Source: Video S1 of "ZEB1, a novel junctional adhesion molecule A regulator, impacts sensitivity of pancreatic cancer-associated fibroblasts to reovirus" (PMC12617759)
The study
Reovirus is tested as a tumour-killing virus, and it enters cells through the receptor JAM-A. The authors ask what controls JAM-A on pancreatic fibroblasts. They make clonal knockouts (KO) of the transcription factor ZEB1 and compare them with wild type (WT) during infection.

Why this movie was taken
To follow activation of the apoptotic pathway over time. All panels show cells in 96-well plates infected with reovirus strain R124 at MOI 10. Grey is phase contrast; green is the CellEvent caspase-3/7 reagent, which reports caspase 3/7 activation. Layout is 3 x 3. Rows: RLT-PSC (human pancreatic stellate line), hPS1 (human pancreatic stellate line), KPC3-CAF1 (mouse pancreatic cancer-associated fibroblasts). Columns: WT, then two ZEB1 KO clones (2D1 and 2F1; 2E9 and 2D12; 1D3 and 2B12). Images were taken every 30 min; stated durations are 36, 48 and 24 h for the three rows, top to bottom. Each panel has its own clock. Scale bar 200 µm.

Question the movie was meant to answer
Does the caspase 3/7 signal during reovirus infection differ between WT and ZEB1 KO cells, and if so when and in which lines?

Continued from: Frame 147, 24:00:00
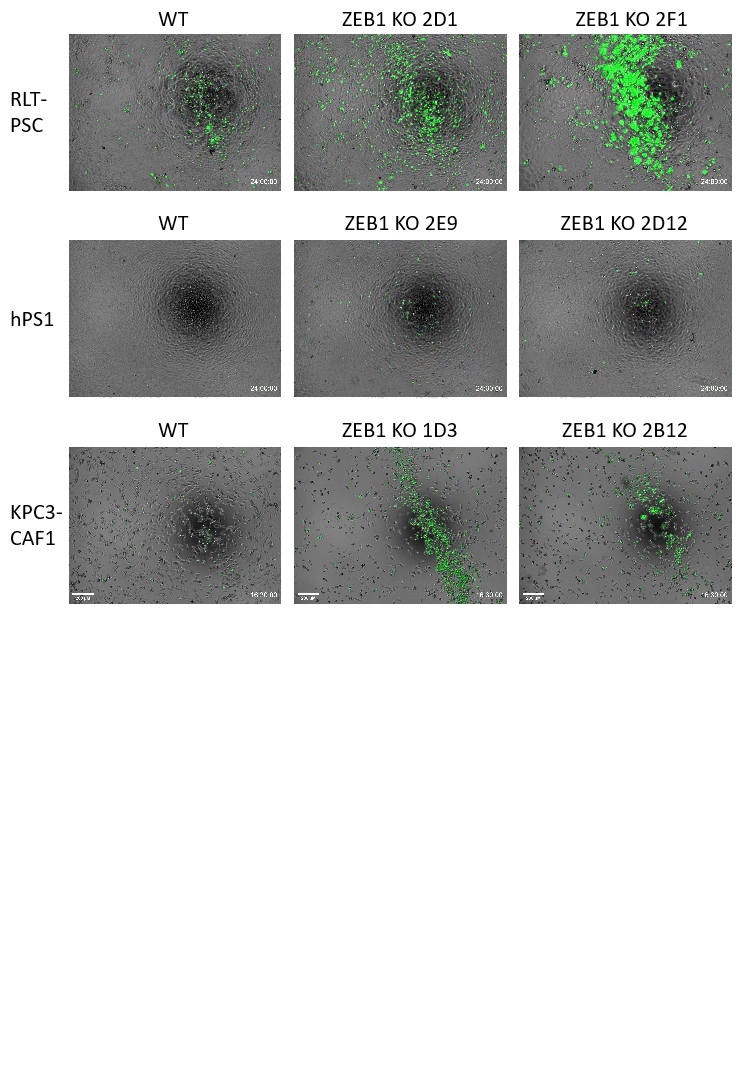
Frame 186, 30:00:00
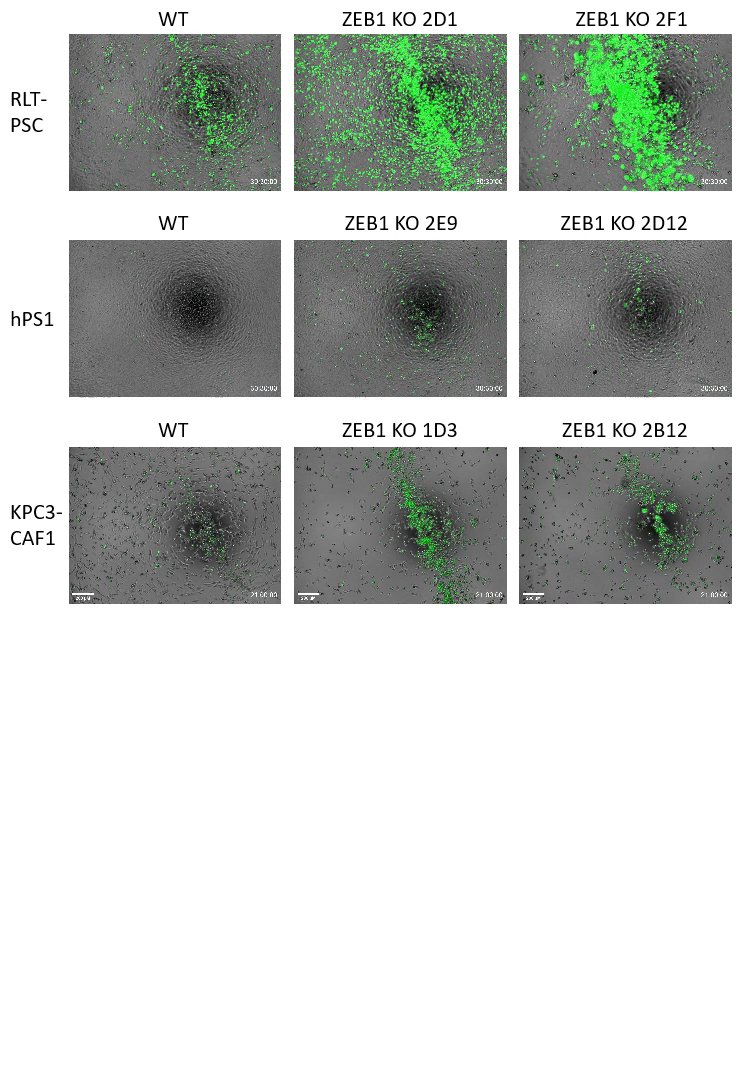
Apoptosis is now spreading through the RLT-PSC ZEB1 knockout 2D1, while WT follows well behind. Caspase 3/7-positive cells multiply steadily in 2D1 throughout this interval, and their share of the field about quadruples to more than 40%. Many lie well away from the central band, so drifting debris cannot easily explain the rise. Those outlying positives also weaken my uneven-detection idea, at least in this well. The band itself probably gathers loosened dying cells. WT more than triples from a much lower start, to about a tenth of the field. Clone 2F1's band widens, but its clumps make new death hard to count.

Among hPS1 cells, both knockouts gain positives over intact layers, mostly from about 28 h and more so in 2E9, and WT stays nearly silent. Death in this line is therefore late rather than absent once ZEB1 is lost.

In KPC3-CAF1, at 21 h, 1D3's band shifts and condenses without clear growth, 2B12's centre brightens slightly, and the few WT positives about double. The levelling in the knockouts could mean that the most susceptible cells have already responded. WT's later, weaker response would fit slower or less productive infection, possibly through lower JAM-A, but this movie measures neither.

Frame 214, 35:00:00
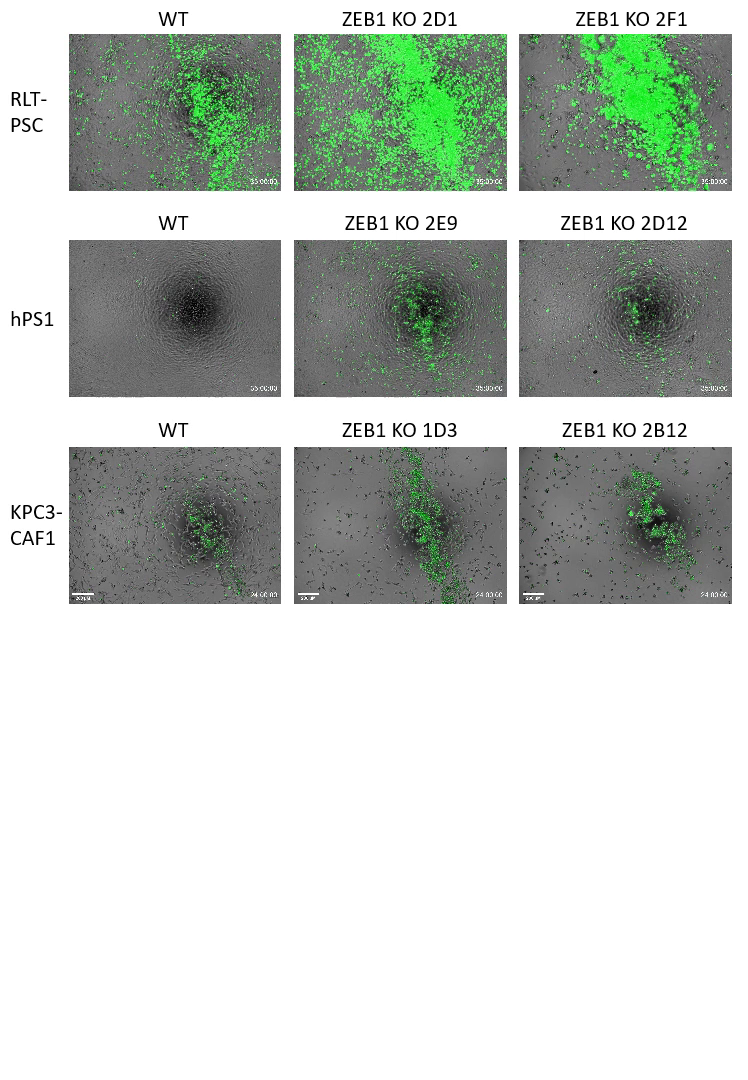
Apoptosis keeps spreading through RLT-PSC 2D1, and WT now follows clearly, so ZEB1 appears to delay or limit this death rather than prevent it. Caspase 3/7-positive cells rise steadily across 2D1, both inside the merging central band and well outside it, to more than 60% of the field. WT rises faster in proportion, more than doubling to about a quarter of the field, with a smaller band and positives beyond it. Several rounds of infection could produce such a rise, but so could asynchronous death after the first round. Clone 2F1's clumps shift and pack together with little net growth, perhaps because few susceptible cells remain, though overlapping signal would hide new deaths.

hPS1 2E9 pulls ahead of 2D12 from about 31 h and increases roughly sixfold, with clustered and scattered positives over a largely intact layer. 2D12 more than doubles. WT stays nearly silent, so the knockouts share a direction but differ in size.

In KPC3-CAF1, at 24 h, 1D3's band holds and 2B12's clumps rearrange, which supports the levelling. WT more than doubles and starts to form a band of its own, but still has about a third of the 1D3 signal, and most WT cells remain spread. Many rounded knockout cells remain unlabelled, leaving undetected or caspase-independent death possible.

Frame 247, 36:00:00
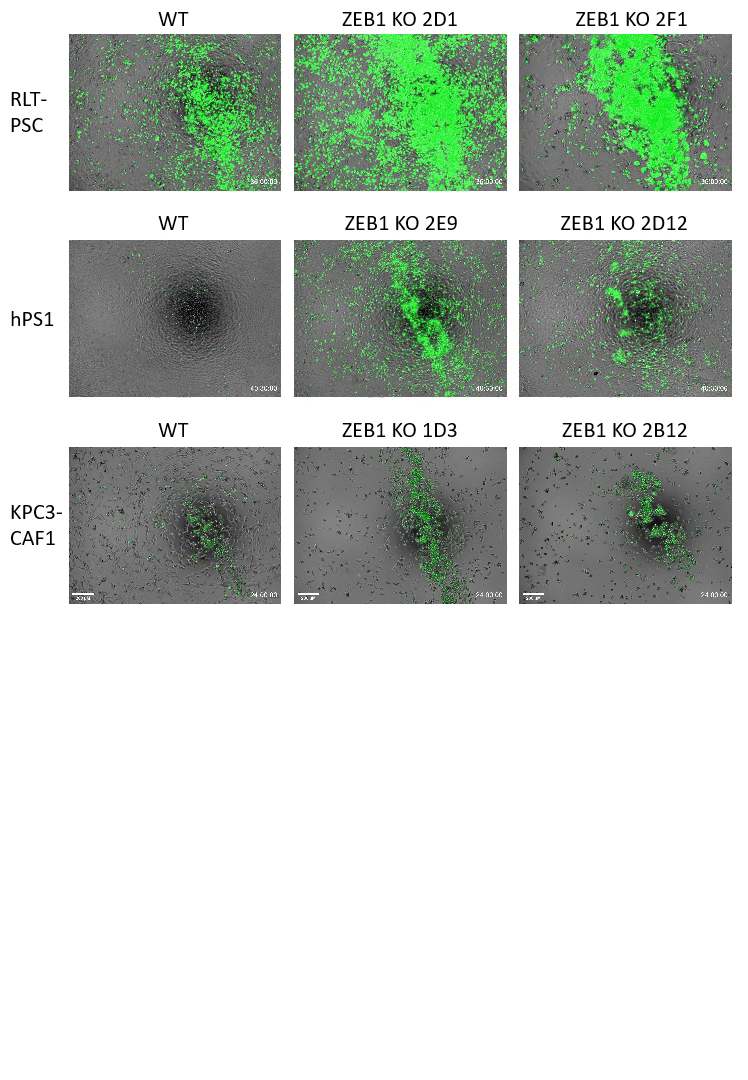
The hPS1 ZEB1 knockouts continue their apoptotic rise, at 40 h 30 min on this line's clock, and their wild type shows its first small gain. In 2E9, caspase 3/7-positive cells more than triple since 35 h, both as dispersed single cells and in growing central clumps. The clumps change shape and place between time points, so they are probably loosened dying cells collecting together. The dispersed positives are better evidence of new death. Clone 2D12 has less signal but grows faster in proportion, with more scattered positives and small shifting clumps.

In WT, a few positives gather from about 36 h in a small patch beyond the centre and hold that place, unlike the drifting knockout clumps, so they are probably cells still in the layer. Both knockout layers remain largely continuous, so most cells are still attached. Their death is slow rather than blocked, and slower infection or a higher apoptotic threshold than in RLT-PSC could explain the delay.

The RLT-PSC record ends at 36 h, with 2D1 and WT slightly higher and 2F1 mainly repacked. KPC3-CAF1 remains at its 24 h endpoint, so its stillness is not evidence of a plateau.

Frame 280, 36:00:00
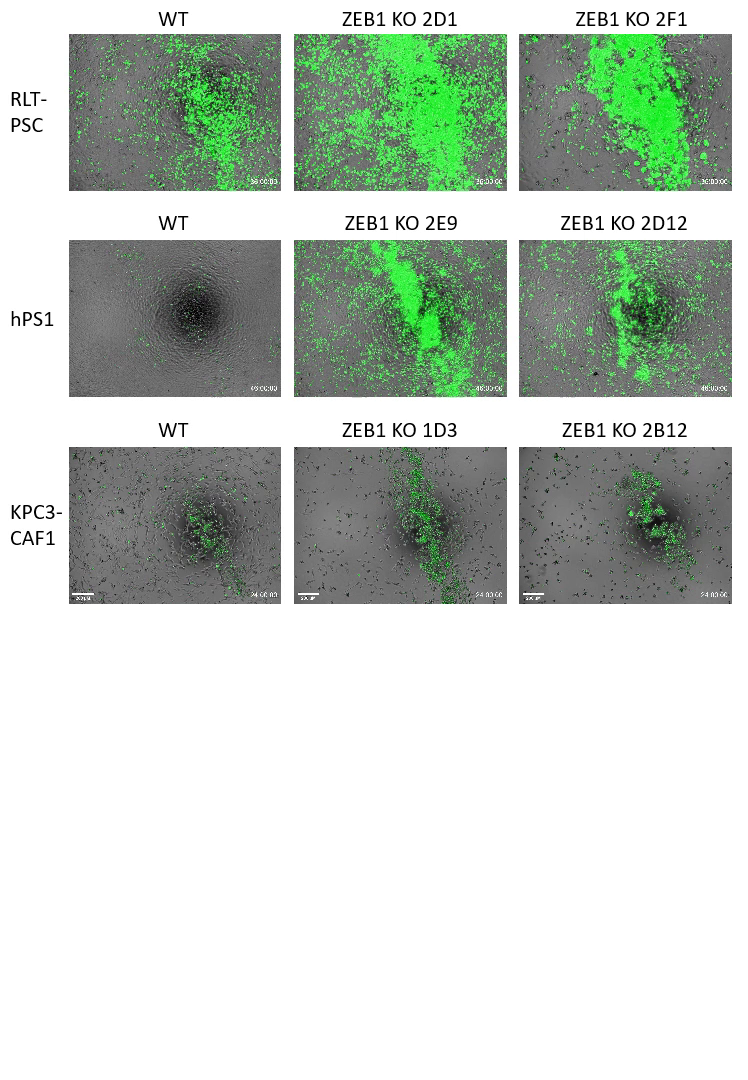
Apoptosis continues to accumulate in both hPS1 ZEB1 knockouts up to 46 h, and WT now begins to follow at a far lower level. In 2E9, the drifting clumps merge into a thick, dense band that still shifts and reshapes from hour to hour, as expected of loosened dying cells gathering above the layer. Caspase 3/7-positive cells also become more numerous well away from the band, so drift alone cannot explain the rise. Clone 2D12 gains scattered positives too, its signal more than doubles, and its separate clumps join into a narrower band.

The increase is gradual, without a synchronous burst, which fits cells reaching the apoptotic threshold at different times, perhaps with later infection rounds contributing. Much of the layer between positives still looks attached.

The WT positives about double but remain roughly a hundredfold below 2E9. They appear in several small patches that keep their places and enlarge, which could reflect virus passing from a few infected cells to their neighbours, although virus is not visible. Limited entry through JAM-A, poor replication or resistance after entry could each keep WT so low; caspase activity alone cannot separate these.

RLT-PSC and KPC3-CAF1 remain at their endpoints and add no new evidence.

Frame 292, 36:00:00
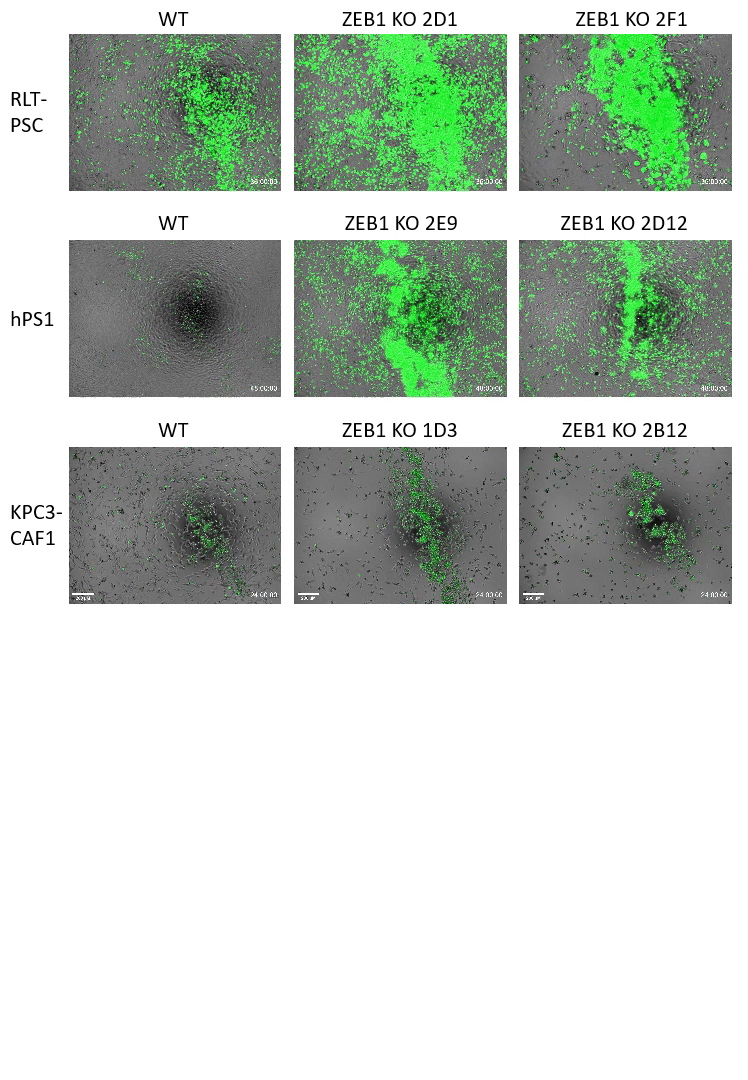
Apoptosis is still accumulating in both hPS1 ZEB1 knockouts when this line's record ends at 48 h, and WT positives double again in these two hours, in enlarging patches over an otherwise intact layer. WT still covers about 1% of the field, against half in 2E9 and a third in 2D12. In 2E9, the dense band breaks up and repacks within about an hour into a mass at the lower edge, far too mobile for attached cells. Its total signal rises only modestly, so most of the change there is transport of cells already dying. Clone 2D12's band straightens and thickens, with a few more scattered positives. The stationary WT patches look different, like local foci in which neighbouring cells die one after another, probably as infection spreads between them.

Across the movie, knockouts generally show earlier and stronger activation than their WT: KPC3-CAF1 from about 10 h, RLT-PSC 2D1 from about 20 h, and hPS1 weakly from about 15 h and strongly from about 31 h. WT follows in every line, so the difference is one of timing and extent. Clone 2F1's poor start makes it weaker evidence. In earlier work, hPS1 lacked JAM-A and died readily once given it (PMC9750869), so ZEB1 restraining JAM-A would fit. Without uninfected controls or virus measurements, clone fragility or greater apoptotic sensitivity remain possible.

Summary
Reovirus is known to enter through JAM-A, uncoat and replicate, and infection can activate caspases 3 and 7. CellEvent reports those executioner caspases, not virus. After quiet early hours in most wells, apoptosis built up cell by cell, without a synchronous burst. KPC3-CAF1 cells of all genotypes first flattened and spread; then both ZEB1 knockouts rounded up by 12 h on their own clock while WT stayed spread. Caspase-positive cells rose in 1D3 from about 10 h and in 2B12 one to two hours later, while WT rose from about 13 h 30 min and stayed lower to 24 h. RLT-PSC 2D1 pulled away from WT from about 20 h and covered over 60% of the field by 35 h, when WT had reached about a quarter. Clone 2F1 already held dead or dying cells at time zero, and its signal then thickened. Both hPS1 knockouts held a few positives from about 15 h and rose steeply from about 31 h, 2E9 first. hPS1 WT stayed almost silent until 36 h, then gained small stationary patches that grew to 48 h. Loosened dying cells probably gathered into the shifting bands.

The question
The movie answers partly: the signal differs by genotype in all three lines, but the cause stays open. hPS1 is clearest: at 48 h positives cover about 52% of the field in 2E9 and 34% in 2D12, against 1% in WT. In RLT-PSC, 2D1 roughly matches WT at 11 h 30 min but covers about twice as much at 36 h (68% against 32%), so WT is delayed rather than spared; 2F1 is confounded by signal present at 0 h. In KPC3-CAF1 the knockouts lead from about 10 h, and at 24 h they still have two to three times the WT signal, partly distorted by banding. Earlier work found hPS1 JAM-A-negative and resistant, and added JAM-A both aided infection and signalled for apoptosis through its PDZ motif (PMC9750869). Without uninfected controls, or JAM-A and virus measurements, the movie cannot show whether JAM-A explains this, or by which of those two routes.

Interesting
First, the late hPS1 WT positives lie in patches more clustered than chance, which stay put and enlarge between 36 and 48 h. I am confident of the clustering. My guess is that a few infected cells, in a line that rarely admits virus, pass progeny to their neighbours; local differences in the layer could do the same. Staining for viral protein over time, with neutralising antibody in the medium, would test it.

Second, many rounded KPC3-CAF1 knockout cells remain caspase-negative at 24 h. They could be loosely attached living cells, cells before caspase activation, or cells dying without caspases. I am fairly confident of the observation but not of the cause. In hPS1, reovirus did not induce MLKL phosphorylation (PMC9750869), but the mouse line may differ. Membrane-permeability dye, phospho-MLKL staining, and caspase or RIPK1 inhibitors would help separate these.

Third, 2F1 carries dying cells from the start while 2D1 does not. ZEB1 loss might weaken adhesion or survival in some clones, but handling or clonal drift seems equally likely. Uninfected replicates, more clones and ZEB1 re-expression would decide.

